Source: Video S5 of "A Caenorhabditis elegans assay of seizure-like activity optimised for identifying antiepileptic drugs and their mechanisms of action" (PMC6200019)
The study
The authors put young adult worms lacking the GABA-A receptor gene unc-49 in droplets containing the convulsant pentylenetetrazol (PTZ), with or without a test drug, and score seizure-like movements by eye.

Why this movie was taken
If Video S5, it shows an unc-49 mutant in PTZ solution after treatment with the antiepileptic drug ethosuximide. The standard protocol is a 2 h drug pre-incubation, then 15 min in 7 mg/ml PTZ with the drug still present; the dose for this worm is not stated. A single worm is seen in one panel under a stereomicroscope, with no fluorescent marker. No clock or scale bar is visible in the frames supplied; frame interval and scale are not given.

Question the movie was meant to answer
How does the worm move in liquid, how coordinated is the movement along the body, and are there repeated head bobs (extension and retraction of the front end along the body axis)?

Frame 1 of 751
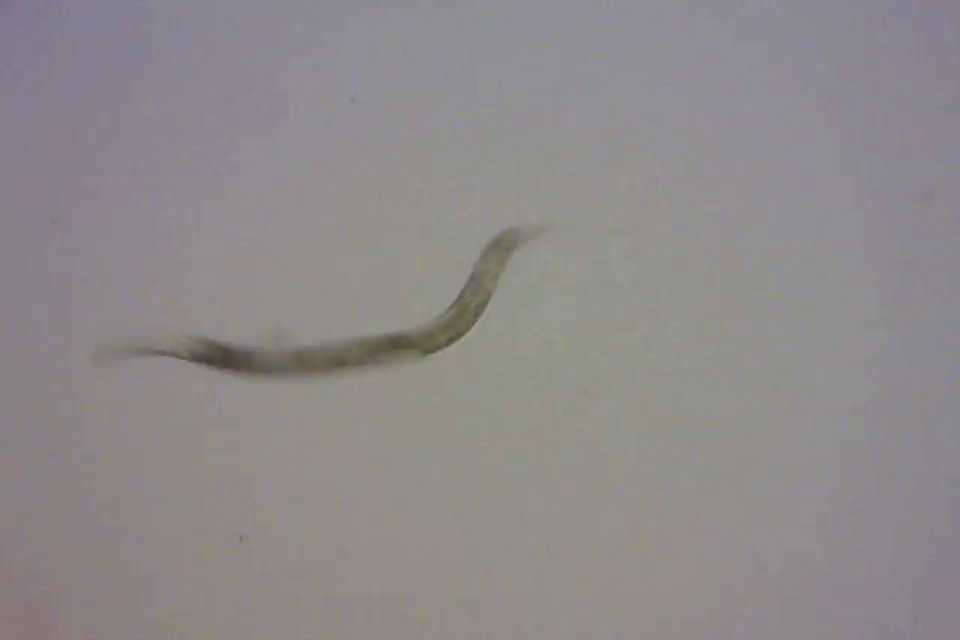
This is one adult *C. elegans* whose body-wall muscles, running in dorsal and ventral strips along its length, bend it against a pressurised, elastic body. In wild-type worms, cholinergic motor neurons contract muscle on one side while driving GABAergic D-type neurons that relax the opposite side through the UNC-49 receptor. This unc-49 mutant lacks that relaxation, so opposing muscles can contract together and shorten the body. PTZ blocks GABA-A receptors in mammals; since UNC-49 is absent here, its convulsant effect must involve other targets. Ethosuximide, thought to block T-type calcium channels in mammals, might calm the excess excitation. The test, if this is the treated worm, is whether bends alternate along the body or whether the head bobs along the body axis.

At this instant the worm is neither rigidly straight nor visibly shortened: it holds a broad bend through the midbody and a tighter, opposite bend near one end, so the two sides are contracting unequally despite the missing receptor. The thin far end is smeared and partly doubled, probably because it is moving fast, while much of the trunk is sharper. Both ends taper and the pharynx is unresolved, so I cannot yet assign the head, and one frame cannot show wave propagation or bobbing.

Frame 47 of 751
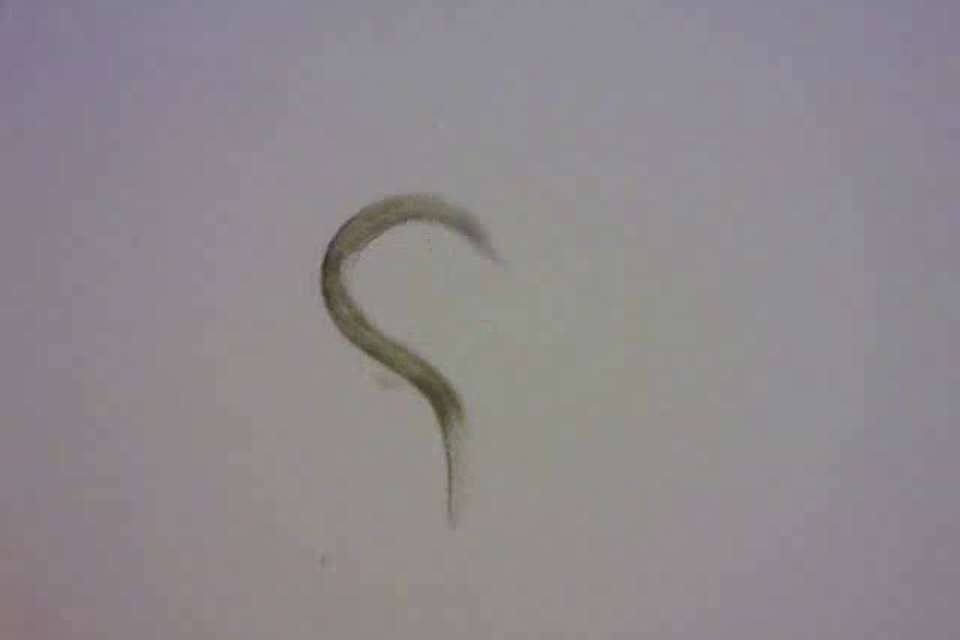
The motor circuit drives one bend to its extreme while the pale end keeps changing direction ahead of it, so unc-49 loss has not locked the opposing muscles together here. One end, with a pale tip beyond an abruptly dark gut, flips to bend the opposite way early on. That bend moves back to midbody, settles there as a deep U, and the older bend in the far half clears off the far tip. Around frames 17-27 the pale end swings back out but straightens only the front, then curls in again until the body closes into a loop and the ends cross. The bend finally spreads into the far half while a new opposite bend forms behind the pale tip. Motor neurons are probably exciting each muscle strip in sequence, with stretch feedback helping carry the wave; the midbody muscle may be slow to let go without UNC-49, so the first outward swing recruits nothing behind it.

The pale stretch could be the pharynx, which would make this head-to-tail forward swimming, but a tail remains possible. Around frame 25 the pale end looks short and blunt with a dark, end-on tip for a few frames; curling out of the plane of view could explain that. No repeated head bobbing is shown.

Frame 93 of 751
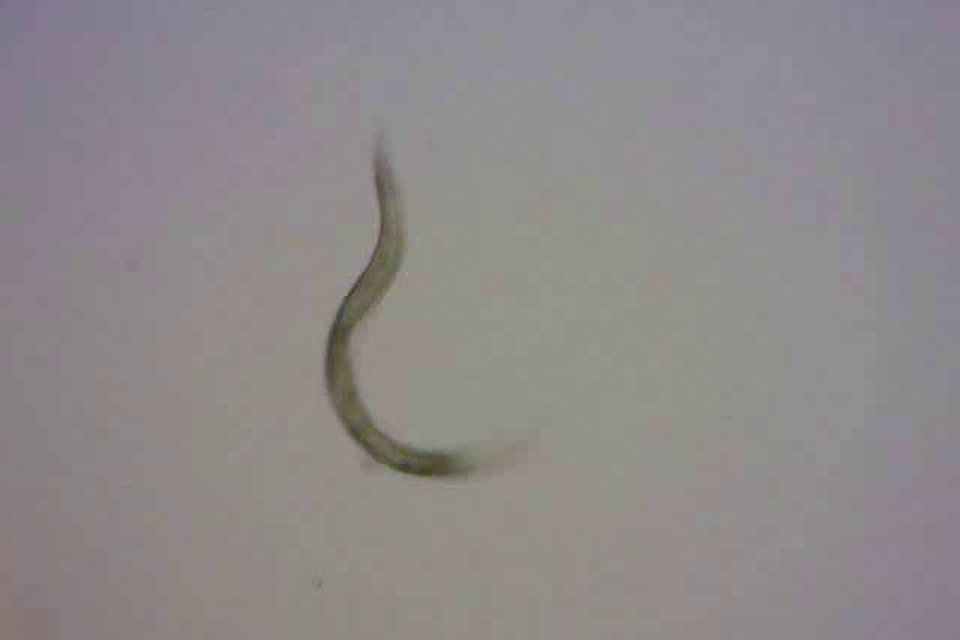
The motor circuit carries bends from the pale end toward the other, so muscle activity remains sequenced along the body without UNC-49. The clearest sequence starts after both ends meet in a loop: the pale end uncurls and bends the opposite way while the original bend persists only in the far half. The worm nearly straightens, then the opposite bend sits in the far half as a new bend in the original direction forms behind the pale end. In other work, loss of GABA signalling slows rapid undulation without abolishing it, suggesting that cholinergic drive and stretch feedback can sustain this pattern.

The wave direction and abrupt start of the dark gut strengthen, but do not prove, the reading that this is a head swimming forward. Coordination is uneven: before the loop, the far half stays bent one way while the pale end turns to join it, perhaps through delayed relaxation or a missed beat. I see no clear whole-body shortening or repeated bobbing, though blur at the pale tip could hide brief retractions.

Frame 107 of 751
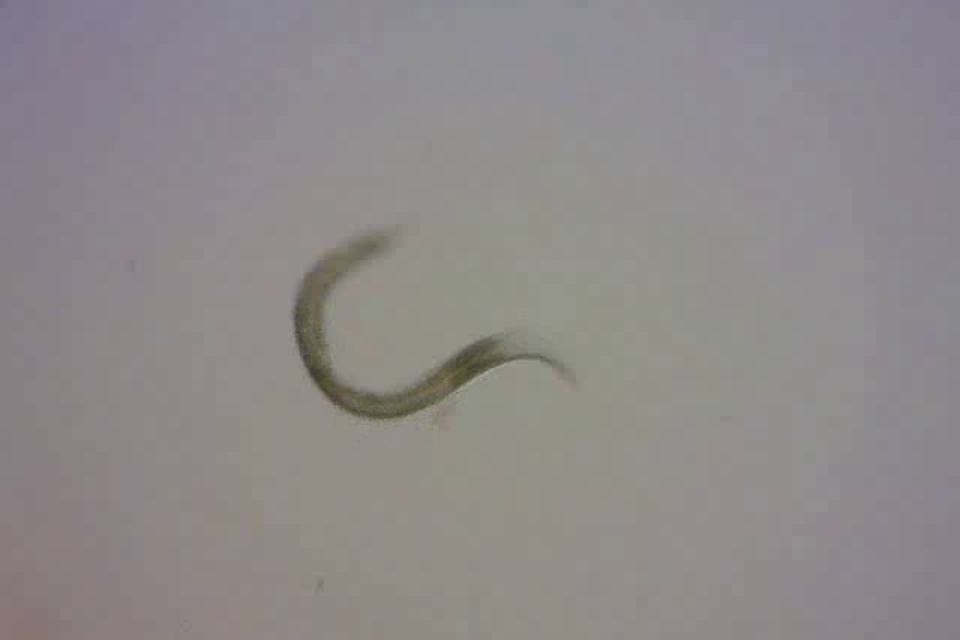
The motor circuit completes a clean handover: one bend travels down the body and the next starts behind it at the pale end. The midbody bend first deepens, while the older, opposite bend in the far half flattens and disappears off the far tip, leaving one C shape. The pale end then pauses near its turning point and swings the other way, starting a new bend while the previous one tightens in the far half. Muscle on the formerly shortened side must therefore be lengthening in sequence even without UNC-49, probably as cholinergic drive is withdrawn and the bent body recoils.

At the pause, the pale end is sharp, broad and translucent beside a more pointed opposite end, favouring a head containing the pharynx and forward swimming. Its length shows no clear retraction there; the later slender look is probably blur or tilt, not a head bob. Coordination is better here than in the uneven episode noted earlier, but one handover cannot attribute that to ethosuximide.

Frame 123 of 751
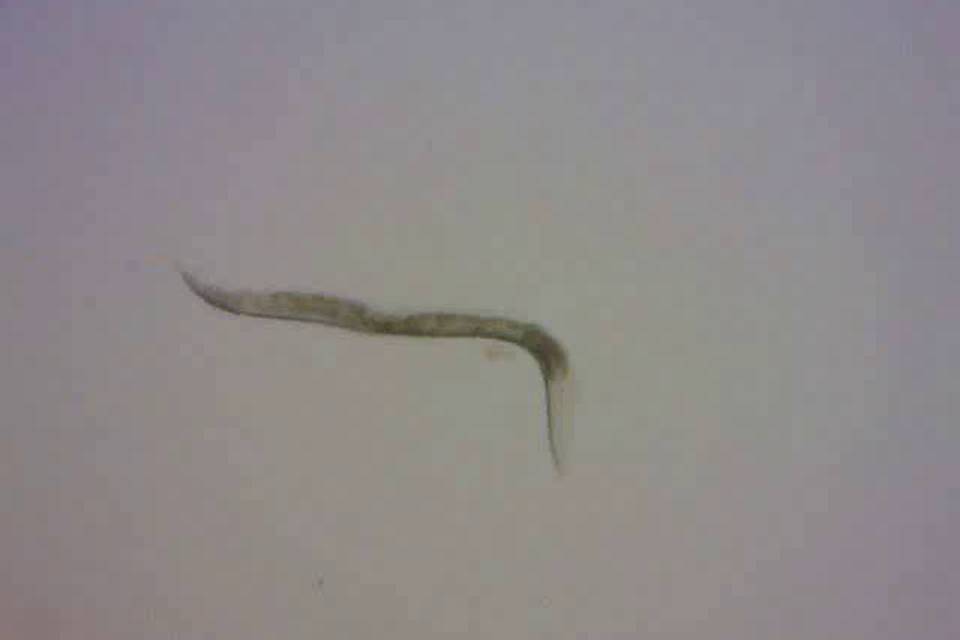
The motor circuit passes the old bend out through the far half, but the bend that replaces it stays close to the pale end. Muscle that held the C shape relaxes progressively until only the far tip still curls the old way, while the pale stretch swings sideways and folds almost to a right angle at the start of the dark gut. The midbody between them is left nearly straight. Balanced relaxation or co-contraction of both muscle sides could produce this; the body is not obviously shortened, so I favour relaxation, with the new wave probably slow to recruit the next muscles.

The unrolling is not steady: the trunk nearly stalls midway, then opens quickly and slows again. The pale end swings without clear retraction, so this is not a head bob. Its needle-like look weakens the case from shape that it is the head, though the wave direction still favours it. The midbody notch in the dark contents is probably vulval or uterine anatomy, revealed as blur falls.

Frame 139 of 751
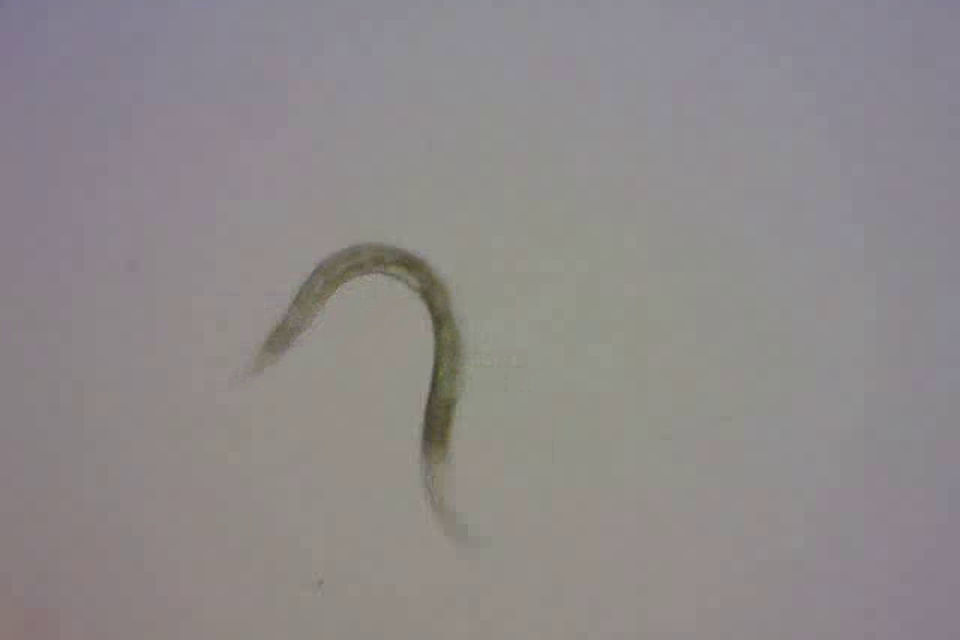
The motor circuit lets the sharp fold at the start of the dark gut fade without a deep bend ever following it through midbody, and the worm rolls over as the next bend forms. The fold opens while only a shallow bend on its side spreads along the trunk, and the far tip loses its old curl. The worm then lies stretched out, nearly straight and at full length, so no large bend is hidden in depth. Within a few frames, a small lump of material that had ridden on one flank, about a third of the way back, slips out of sight. The midbody notch, which faced the other flank, appears on the flank the lump had occupied, so the worm has turned through roughly half a turn about its long axis.

The deep arch then snaps across midbody and far half almost at once, and it bends toward the notch flank. That is the opposite muscle strip from the one that made the fold, so the arch is not the fold arriving late; it is the other side being recruited after the fold was abandoned. The pale end swings back as the arch forms, so a fresh command from there is the simplest cause, though a local build-up of cholinergic drive and stretch feedback is possible. The roll may come from the head, whose muscles can bend it out of the dorsoventral plane, or from fluid forces. The pale end briefly looks short while smeared, then returns broad and translucent, with no repeated bobbing shown.

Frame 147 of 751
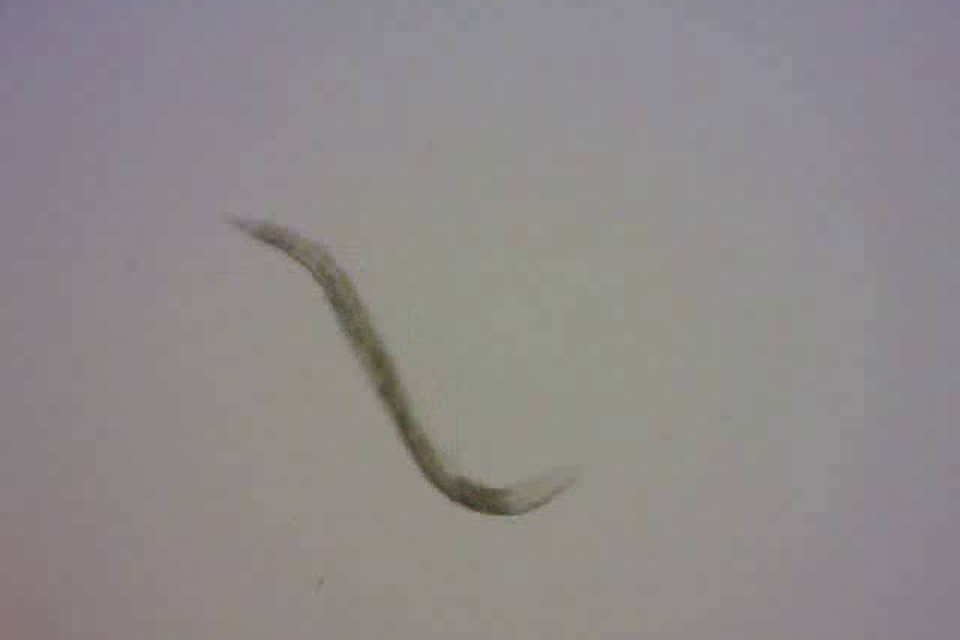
The motor circuit hands over smoothly this time: the deep arch opens and shifts into the far half as the opposite bend, begun at the pale end, spreads back into the dark gut region. By the end, the worm is a shallow S, with a nearly straight midbody between the two bends. Muscle on the arch's inner side, the notch flank, is therefore lengthening while the opposite strip shortens farther forward, probably through withdrawn cholinergic drive, elastic recoil and stretch feedback that recruits the next muscles. Unlike the earlier fold that stayed at the gut boundary, this bend rounds past it, although both are made by the strip on the side away from the notch. Failure to pass that point is therefore intermittent.

The lump stays out of sight, as expected if the worm is still turned over. The pale end turns from a thin crescent to its full, translucent width without clear shortening, which suggests tilt or poor contrast rather than a head bob. The opposite end tapers to a fine point like a tail, favouring forward swimming.

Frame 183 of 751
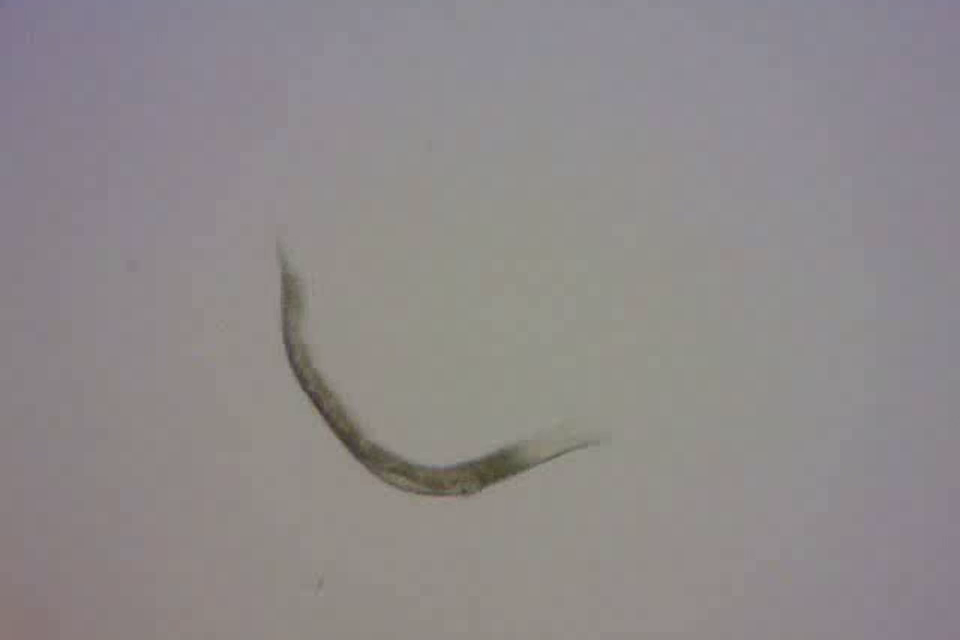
The motor circuit runs a full alternating sequence, with new bends starting faster than old ones clear the body. The pale end's bend moves into the far half while the pale end swings over and bends the front half the other way, toward the notch flank. The pale end then reverses again before that middle bend clears, so three alternating bends share the body. Other unc-49 mutants also swim with shorter, shallower waves than wild type [PMC7986531]; slow muscle relaxation without the receptor might delay clearance here.

The middle bend then weakens around midbody rather than visibly reaching the tail-like end, the worm straightens without clear shortening, and the newest bend spreads into a broad C. From early in this sequence the lump is visible again, but on the opposite flank from where it began, and the midbody notch has switched too; this confirms that the worm had rolled over. As the C forms the lump disappears again and a clear strip beside the front gut faces outward, so the worm is rolling back and I cannot say which muscle strip makes the C.

The pale end shows no repeated retraction; its needle shape largely reflects one visible edge of translucent tissue.

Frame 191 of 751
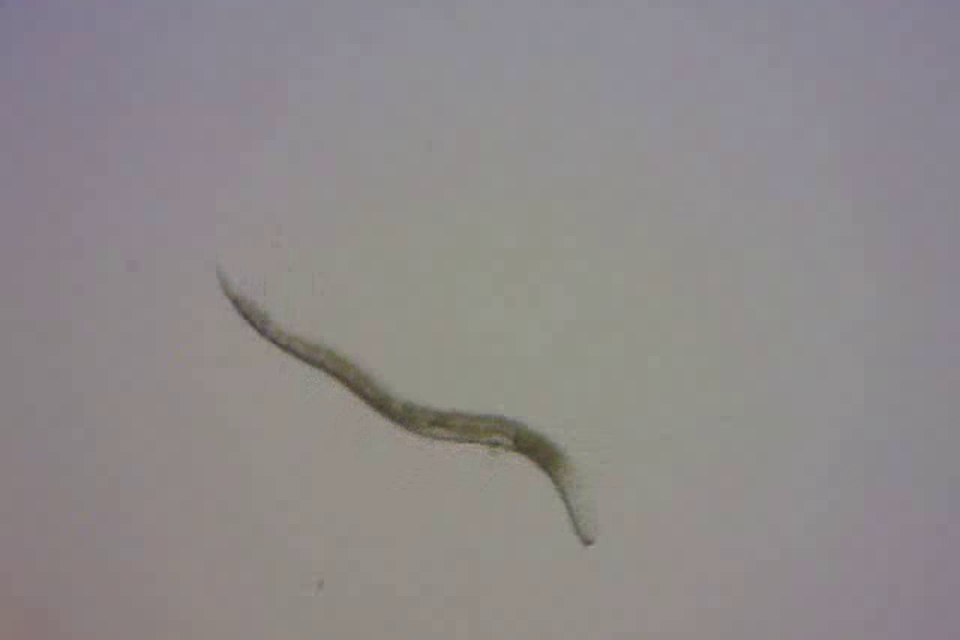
The motor circuit begins the opposite half-cycle at the pale end and carries it into the front of the dark gut, while the broad C opens behind it and the worm finishes rolling back. The pale end flips first; its bend then rounds the gut boundary and deepens, leaving a shallow S by the end. The lump reappears on its original flank, about a third of the body from the pale tip, and the new bend is toward that flank. Withdrawn cholinergic drive and elastic recoil probably let the opposite side lengthen without UNC-49. The roll lasted about 50 frames in all, perhaps because bending that is not confined to one plane turned the worm over and then back.

The old bend does not clear evenly: weak remnants stay at midbody and near the tail-like end, with a nearly straight stretch between them. This suggests patchy relaxation more than whole-body co-contraction, since the trunk is not clearly shorter. At the very end the pale tip turns dark and blunt, as if seen end-on while it curls out of the plane of view; it has not cycled in and out.

The lump is not vulval: the vulva normally opens near midbody, where the separate notch lies.

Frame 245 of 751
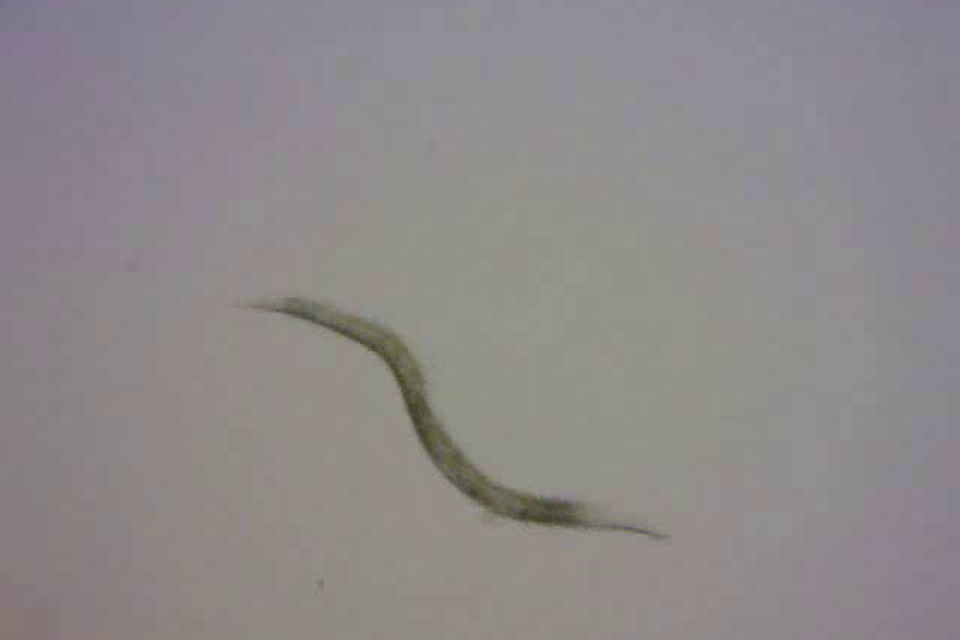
The motor circuit keeps reversing bends in the front half, while the tail-like half is bent toward the lump-bearing side for most of the interval. The pale end swings toward the lump three times, about 16-20 frames apart, and each time the far half curls that way soon after, whereas the bends away from the lump stay shallow and barely reach it. Twice three alternating bends share the body; the third lump-side bend then takes over midbody to make a broad C before an S replaces it. The far half may relax slowly without UNC-49, or the bends away from the lump may be too brief to recruit it.

The pale stretch is visibly shortened once, to roughly half its usual length around frames 191-201, with a dark rounded tip. The dark trunk behind it keeps its length, and the pale end returns to full length and does not cycle again, so a head curled toward or away from the viewer fits better than a bob, although a single retraction is not excluded. At full length the pale stretch is close to a fifth of the body, fitting a pharynx and supporting the head assignment. The lump hangs slightly off the body a third of the way back, ahead of the midbody notch, so it is probably adhering material.

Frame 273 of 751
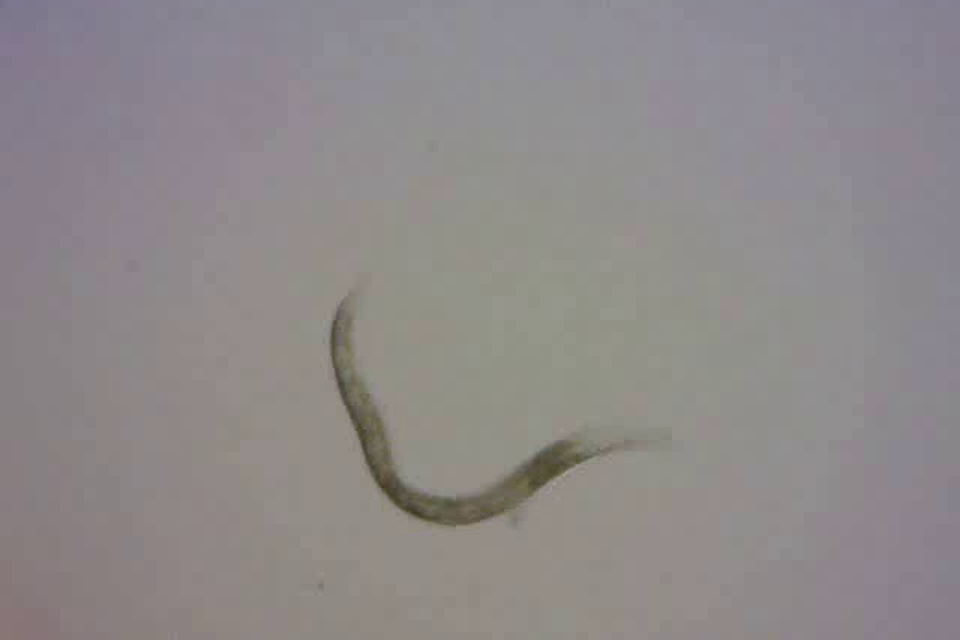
The motor circuit passes one bend cleanly toward the tail-like end, but the opposite bend behind it fades. The front bend away from the lump-bearing side moves back through midbody into the far half, where it replaces the old lump-side curl. This weakens my earlier suggestion of a persistent one-sided bias there. Meanwhile, the pale end folds toward the lump and stays there, then swings back as the trunk straightens. That fold spreads only into the front third, leaving a nearly straight stretch between two same-side bends once a new arch forms.

Early command reversal or weak posterior recruitment could cut the fold short. Without clear shortening, strong co-contraction remains less likely. The new arch then reaches midbody as the pale end starts another reversal, so coordination recovers. The pale end swings sideways; its brief blunt look at the arch is smeared and does not establish a head bob. The lump separates slightly from the body, as adhering material would.

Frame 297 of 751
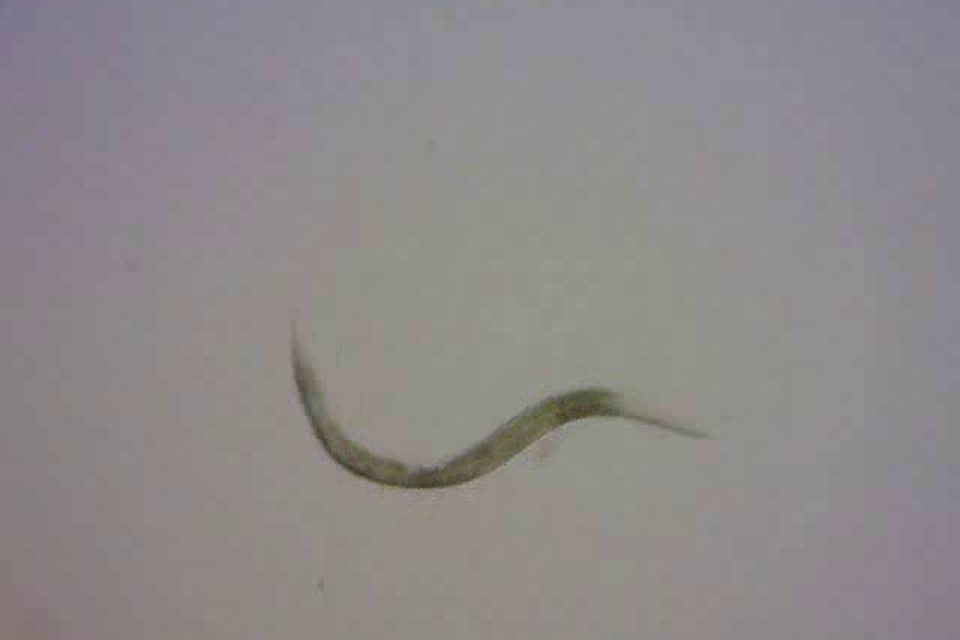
The motor circuit cuts one bend short, then completes the next handover. The pale end first swings toward the lump-bearing side, and its bend rounds the front of the dark gut, but midbody never visibly joins it: the trunk stretches out, keeping a shallow kink from the old arch. The pale end then whips back and the arch redeepens into a U, leaving only a weak opposite bend near the tail-like end.

This repeats the earlier truncated fold on the same side, so recruitment behind the front third may be weaker for that muscle strip, or the head reverses command before midbody muscle relaxes. A rapid passage could still be missed. The extended worm is not clearly shorter, again arguing against strong co-contraction.

The second reversal works: the front bends toward the lump as the arch moves into the far half, making an S. UNC-49 loss thus leaves propagation intact but irregular. The pale end sweeps sideways without repeated retraction, so this is not head bobbing.

